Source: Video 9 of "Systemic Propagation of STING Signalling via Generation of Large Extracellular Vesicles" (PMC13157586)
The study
The authors use a Drosophila larval tumour model, in which clones of eye-antennal disc cells express oncogenic RasV12 and lack the polarity gene scribble (RasV12, scrib-/-), together with human cancer cell lines. They study large extracellular vesicles and test whether STING, JNK and FAK signalling have a part in their production.

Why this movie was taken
It shows the edge of a RasV12, scrib-/- tumour with no added knockdown, as the reference for similar movies in which Sting, Bsk (the fly JNK) or Fak is depleted. The eye disc was dissected from a larva 7 days after egg laying and filmed live ex vivo in culture medium by confocal microscopy. GFP (green) marks the clone cells; cells outside the clone are not labelled. Single panel, z-projection. The printed clock (hrs:mins) runs from 00:00 to 00:31, with 32 frames, so about 1 min per frame. Scale bar 10 µm.

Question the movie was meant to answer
How does the edge of the tumour clone behave over about half an hour, and does its outline change or stay the same?

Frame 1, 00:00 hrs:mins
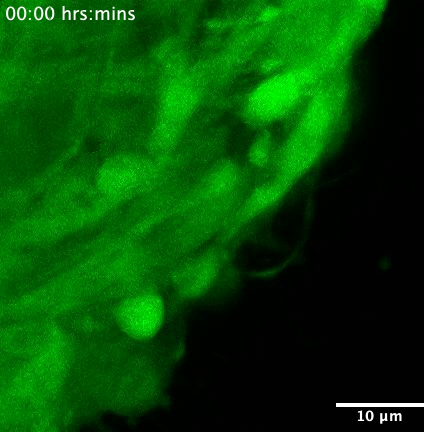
These eye-disc cells carry two cooperating lesions: RasV12 drives growth and survival signalling, while loss of Scribble removes the cue that keeps an epithelial cell's apical and basolateral domains apart. In earlier work on this model, JNK, which would otherwise help eliminate scrib-/- cells, is turned by RasV12 towards invasion and continued growth, with remodelling of actin and matrix (PMC7012784). FAK links integrin adhesions to that cytoskeleton, and STING is the third candidate here. The movie asks how mobile the tumour's surface is when all three are intact, since large vesicles would probably have to bulge and pinch from such a surface.

At the start the clone no longer looks like a columnar epithelium. GFP-filled cells lie as elongated, overlapping bundles along the margin, mixed with a few rounded bodies, the clearest 4–5 µm across, that could be rounded cells, cell ends or large blebs. The margin is smooth where stretched cells run along it, but lower down it is lobed and ragged, with a dim lobe 3–4 µm wide beside one marginal cell. A thin GFP-positive process arches about 5 µm out and returns to the margin, so it is a loop joined at both ends, and a faint bridge crosses the space beneath it. A needle-thin straight thread sticks out where the loop's upper end joins; filopodia or retraction fibres of clone cells would look like this. A faint speck lies free beyond the edge; its origin is unknown. One frame cannot show which structures are moving.

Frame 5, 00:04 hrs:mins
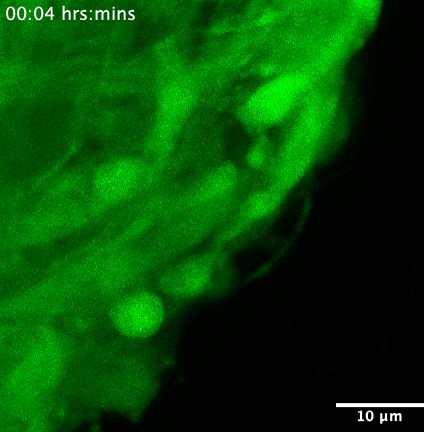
The tumour's core holds its architecture while its surface remodels on a scale of minutes. The stretched cells keep their order and contacts, but the looped process tightens: its lower limb loses its hooked bend and its furthest reach falls from about 5 to under 4 µm. Both ends stay joined and the dim bridge beneath it persists, so no free tip is being withdrawn; shortening of the strand, bending in the medium or movement out of the imaged depth are all possible. The straight thread, about 5 µm long, still projects at the loop's upper end, and a second one shows at the ragged margin at 00:01–00:03, so these clone cells carry several fine extensions.

Along the ragged margin, a small projection present at the start disappears and the edge draws back by about a micrometre, as local actomyosin contraction could do. A speck about 0.6 µm across sits just beside it at 00:04, near where the second thread ran; its separation from the membrane is not seen. Higher up, a dim shoulder stands out more clearly beyond the bright marginal cell, either a shallow bulge or a neighbouring cell at another depth. The bright round body stays in place without detaching. The free speck shifts nearly 4 µm within a minute and then vanishes, which fits drifting material.

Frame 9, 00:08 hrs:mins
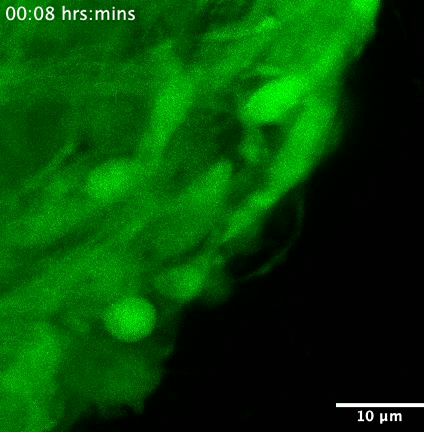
The tumour edge is reshaping cell by cell: contacts hold while individual cells change form. The clearest case is the marginal cell above the looped process. Its rounded, bright outer end narrows to a wedge, and by 00:08 the cell is a slim spindle with a slight waist. Either tension from neighbours is stretching it or its own actomyosin cortex is redistributing cytoplasm; a tilt in depth could look similar. Several nearby cells shift inward by 0.5–1 µm, the round body furthest, while the bright oval cell higher up moves only about 0.4 µm, so this is probably slow tissue deformation rather than simple stage drift. The lower lobe holds its rim.

The round body tapers at its inner side around 00:05–00:06, then rounds again, suggesting a pliable cortex. The looped process keeps a reach of about 4 µm but fades, its bridge thins, and the straight thread at its upper end is lost to view after 00:05. The dim shoulder also becomes less prominent, giving no support for a bulge maturing into a vesicle. The tiny speck beside the lower lobe lies about 2 µm further along at 00:05 and is gone a minute later; it is too small and brief to say whether the tumour released it.

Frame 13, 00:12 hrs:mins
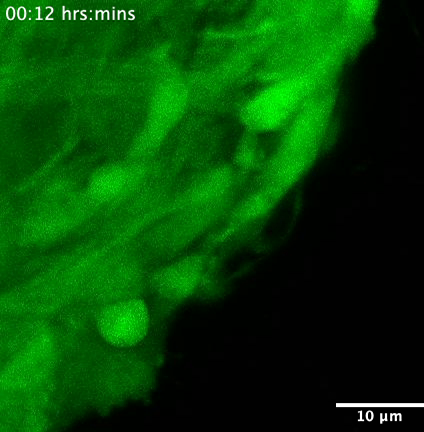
The tumour edge keeps reshaping by deforming individual cells, and parts of the margin now move towards each other. The oval cell shifts about 0.7 µm along the margin towards the lower lobe, while the lobe's underside draws back about 1 µm the opposite way. Opposed movements cannot come from stage drift alone; contraction of the tissue or a slow turn of the explant would fit better. The round body is nearly circular until 00:09, then develops a flattened, angular side, clear at 00:11–00:12. It remains smooth and bright, so pressure from neighbours or uneven tension in its cortex is more likely than blebbing breakdown.

The spindle cell gathers its cytoplasm in its upper part and its inner end thins to a tail. The looped process sinks to about 2.5 µm from the margin, and the dim bridge beneath it thickens again by 00:12 where a fringe reaches out from under the spindle cell; a spreading membrane sheet, or the loop closing down onto the tumour, could do this. The lower lobe makes small nubs along its rim. One is a round knob about 1 µm across on a narrow neck at 00:10, no longer recognisable a minute later; it may have been taken back, and at one frame per minute release can be neither seen nor excluded.

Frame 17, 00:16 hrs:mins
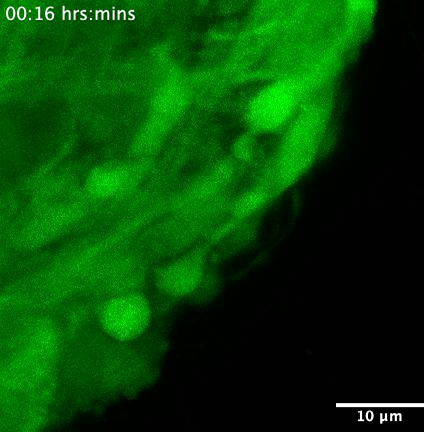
The tumour margin is now rounding out locally: dim bulges smooth into convex lobes while the cells behind them keep their contacts. Under the spindle cell, the dim fringe fills out by 00:15 into a smooth-edged wedge. The wedge still meets the looped process at 00:16, leaving one dark space on either side of the contact, so a membrane bridge between loop and tumour remains the simplest reading. The loop persists as a faint arc.

Next to the round body, the marginal cell becomes a teardrop, drawing a tail toward the spindle cell, probably under tension through a shared contact. The dim lobe beside it, present since the start, juts out about 0.6 µm further at 00:15 and is back by 00:16. So brief an excursion suits a bleb, where pressure pushes out weakly supported membrane before the cortex recovers, although a cell shifting in depth could look alike. A ring-like body about 1 µm across sits near the tail, possibly a vesicle, but its origin is not visible. The round body loses its flat side, so that deformation was reversible. Needle-thin threads project from the lower lobe and, at 00:13–00:15, from beside the loop's upper end, so the surface is still putting out or uncovering fine extensions. Nothing visibly detaches.

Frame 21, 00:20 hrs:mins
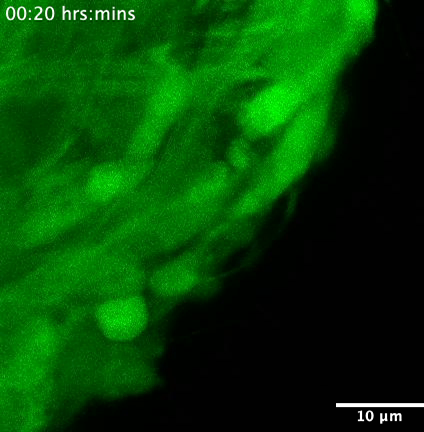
The tumour margin releases local strain in this interval: the teardrop cell loses its tail toward the spindle cell by 00:18 and settles into an oval lying along the edge, with a clearer dark cleft on its inner side. A pull through a shared contact that then let go would explain this, though the tail could also have left the imaged depth. The dim lobe beside it draws in by about 0.5 µm and fades but does not disappear, as a bleb partly pulled back by its actomyosin cortex might, or a neighbouring cell sinking in depth. The ring-like body breaks into indistinct specks and disappears, so neither gives evidence of vesicle release.

The looped process sinks almost onto the margin at 00:18–00:19, barely 1.5 µm out, then opens slightly so that by 00:20 its lower limb runs as a fine thread to the oval cell's outer end; both ends remain tethered. The round body becomes angular again, with a flattened inner side. The lower lobe loses its nubs as its rim smooths, drawing back about a micrometre where they stood but hardly elsewhere, and leaves a pointed corner. From the lobe's side a needle-thin thread reaches about 7 µm into the medium at 00:19–00:20, probably a filopodium or retraction fibre. Nothing is seen to detach.

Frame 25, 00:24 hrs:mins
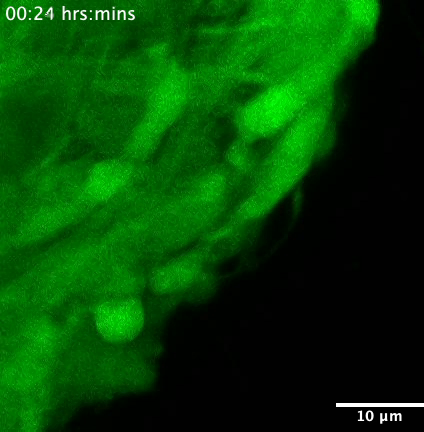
The tumour edge keeps its cell arrangement while individual cells redistribute their cytoplasm. The former teardrop cell is the clearest case: from about 00:22 it lengthens and tilts along the margin, until by 00:23–00:24 it is about twice as long as wide. The spindle cell keeps its waist and thin tail, but its thick outer end lies ever more closely against the long marginal cell above it, and a dark cleft opens behind the two. Marginal cells that slide along the edge past the deeper tissue would give both the stretching and the cleft, although a change of overlap in depth could contribute.

The dim lobe persists and blurs into the former teardrop's outer end; a neighbouring cell at another depth fits at least as well as a bleb. The looped process bows outward by just under 1 µm, widening the gap beneath it, while both ends remain joined to the tumour; the tether is slack rather than pulled tight. The round body stays flat-sided.

The lower lobe's pointed corner blunts and draws back by roughly 1 µm, possibly by local actomyosin contraction, while the rest of its rim hardly moves. From the upper edge a straight thread reaches outward, with a bright bead under 1 µm across on it at 00:22. No vesicle is seen leaving.

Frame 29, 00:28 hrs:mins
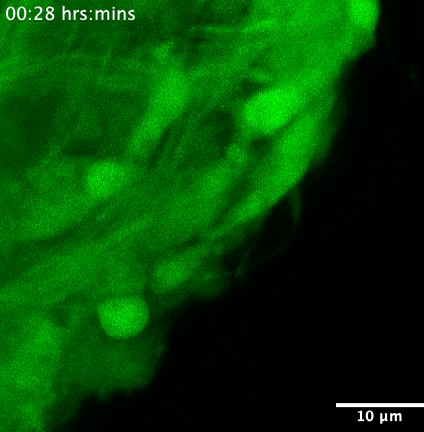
The tumour margin keeps its cells drawn out along the edge. The spindle cell loses its waist at 00:25 and is briefly an even rod, probably as a local constriction relaxes, then tapers again to a thin tail by 00:27. The former teardrop cell, already about twice as long as wide, shortens slightly at 00:26 and is longest at 00:28. Tension along the row of marginal cells would explain both, although changing overlap in depth could add to it, and neither cell clearly leads the other. The round body stays flat-sided, is widest at 00:27, and moves back outward by about half a micrometre, so its inward shift was partly reversible; it remains smooth and bright, as expected of a pliable cell squeezed by its neighbours.

The looped process keeps its outward bow, but its lower end now meets a faint strand from the tumour at a small peak, suggesting that its anchorage shifts while it remains tethered. The lower lobe puts out a knob about 1 µm across at its corner at 00:25, gone by 00:26, and then fine nubs along its rim, so this membrane remains active; withdrawal is likely, but release between frames cannot be excluded. The straight thread at the upper edge brightens at 00:27, so the faint material there is at least partly an attached extension and not a released body.

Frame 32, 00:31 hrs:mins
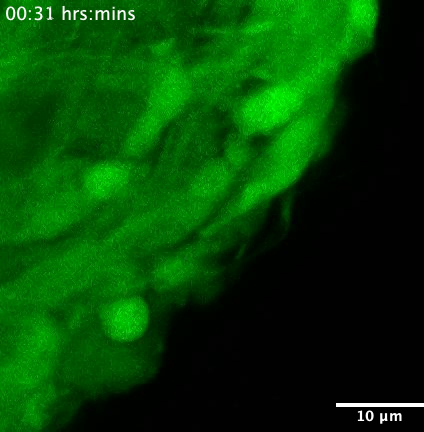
The tumour margin ends the half hour with another reversal: the stretching of its cells along the edge eases. The spindle cell's outer end fills into a bright rounded bulge against the long marginal cell at 00:29–00:31, so cytoplasm is gathering there again, and the former teardrop cell shortens at 00:30. The dark cleft behind them lengthens, suggesting looser contact with deeper neighbours, although a depth shift could contribute. The squeezed round body becomes nearly circular again from 00:29, as an elastic cortex would allow.

The looped process draws in by about 0.5–1 µm and its upper limb thickens, while a dim fringe spreads beneath the spindle cell and partly fills the gap; renewed membrane spreading is possible. A straight thread again projects at the loop's upper end, and the one at the upper edge is shorter but still there. The lower lobe sharpens its corner at 00:29, then smooths and rounds it, probably by local cortical contraction.

Over 31 minutes the upper outline stays within about a micrometre, whereas the lower lobe's rim retreats 2–3.5 µm, about 1–1.5 µm more than the tissue beneath it. Finer details change repeatedly by about a micrometre. No vesicle release is visible, and this movie alone cannot assign the motion to STING, JNK or FAK.

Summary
RasV12 sustains growth and survival signalling in these cells, while loss of Scribble removes the polarity that would keep them in an orderly epithelium. In earlier work, this combination redirects JNK towards invasion and cytoskeletal remodelling (PMC7012784). Here the clone is a mass of elongated, overlapping cells with a few rounded bodies at its margin. Its architecture holds for 31 minutes while single cells deform.

A marginal cell narrows to a spindle by 00:08, keeps a waist and tail to 00:24, is briefly a rod at 00:25 and ends with a rounded bulge at 00:30–00:31. Its neighbour is a teardrop at 00:16, an oval by 00:18, stretched from 00:23 to 00:28, then shorter. Alternating tension and relaxation, probably from actomyosin and cell contacts, would explain this. The lower lobe retreats while its rim makes and loses nubs. The round body flattens and recovers. A thin loop stays tethered at both ends, but its reach falls from about 5 to about 2 µm, and needle-thin threads come and go along the margin.

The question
The tumour edge keeps its overall contour but is not still. Its details change by about a micrometre over minutes, often reversibly, and on top of this the lower lobe's rim retreats 2–3.5 µm, while the upper outline stays within about a micrometre. The lower rim (00:00, 00:10, 00:16, 00:25, 00:31), the dim lobe beside the teardrop cell (00:15–00:22) and the loop (00:00, 00:19, 00:31) show this best. No vesicle is seen pinching off: knobs about 1 µm across at 00:10 and 00:25 are gone a minute later, and the free specks are small and brief. In another movie of the same genotype from this study, free bodies 2–3 µm across lie beside the margin, so such vesicles can be seen when present.

The movie answers the question partly. Tissue displacement explains part of the lobe's retreat, and it is not uniform: the upper marginal cells and the lower lobe approach each other, so contraction or a slow turn of the explant is involved as well as drift. The projection cannot always separate bulging from a cell changing depth. It cannot show whether STING, JNK or FAK drives the motion. In single companion movies the JNK- and FAK-depleted margins look smoother, without such loops, while a STING-depleted margin still carries thin threads; one clone each is too few to conclude from.

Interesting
1. The loop is anchored at both ends from the start, sinks almost onto the margin at 00:18–00:19 and bows out again by 00:24. Straight threads about 5–7 µm long also project at the loop's upper end, the lower lobe and the upper edge. Retraction fibres, cytoneme-like signalling protrusions or stretched membrane remnants are possible. I am fairly sure they are real, but unsure of their identity. Membrane, actin and tubulin markers, with laser cutting to test tension, would help.

2. The bright round body, 4–5 µm across, flattens at 00:12, rounds by 00:16, is flat-sided again from about 00:20 to 00:27 and rounds by 00:31, suggesting an elastic cortex pressed by neighbours. The shape changes are clear; their cause is not. It could be a mitotic cell, a dying cell or a large attached vesicle. DNA, phospho-histone H3 and caspase markers would separate these.

3. The upper marginal cells shift along the edge by about 1.5 µm relative to the tissue behind them, and a dark cleft opens between the two. The outer layer may be sliding over the core as the tumour contracts; confidence is moderate, since turning of the explant adds to it. Myosin and cadherin reporters, faster volumetric imaging and junction ablation could test this.

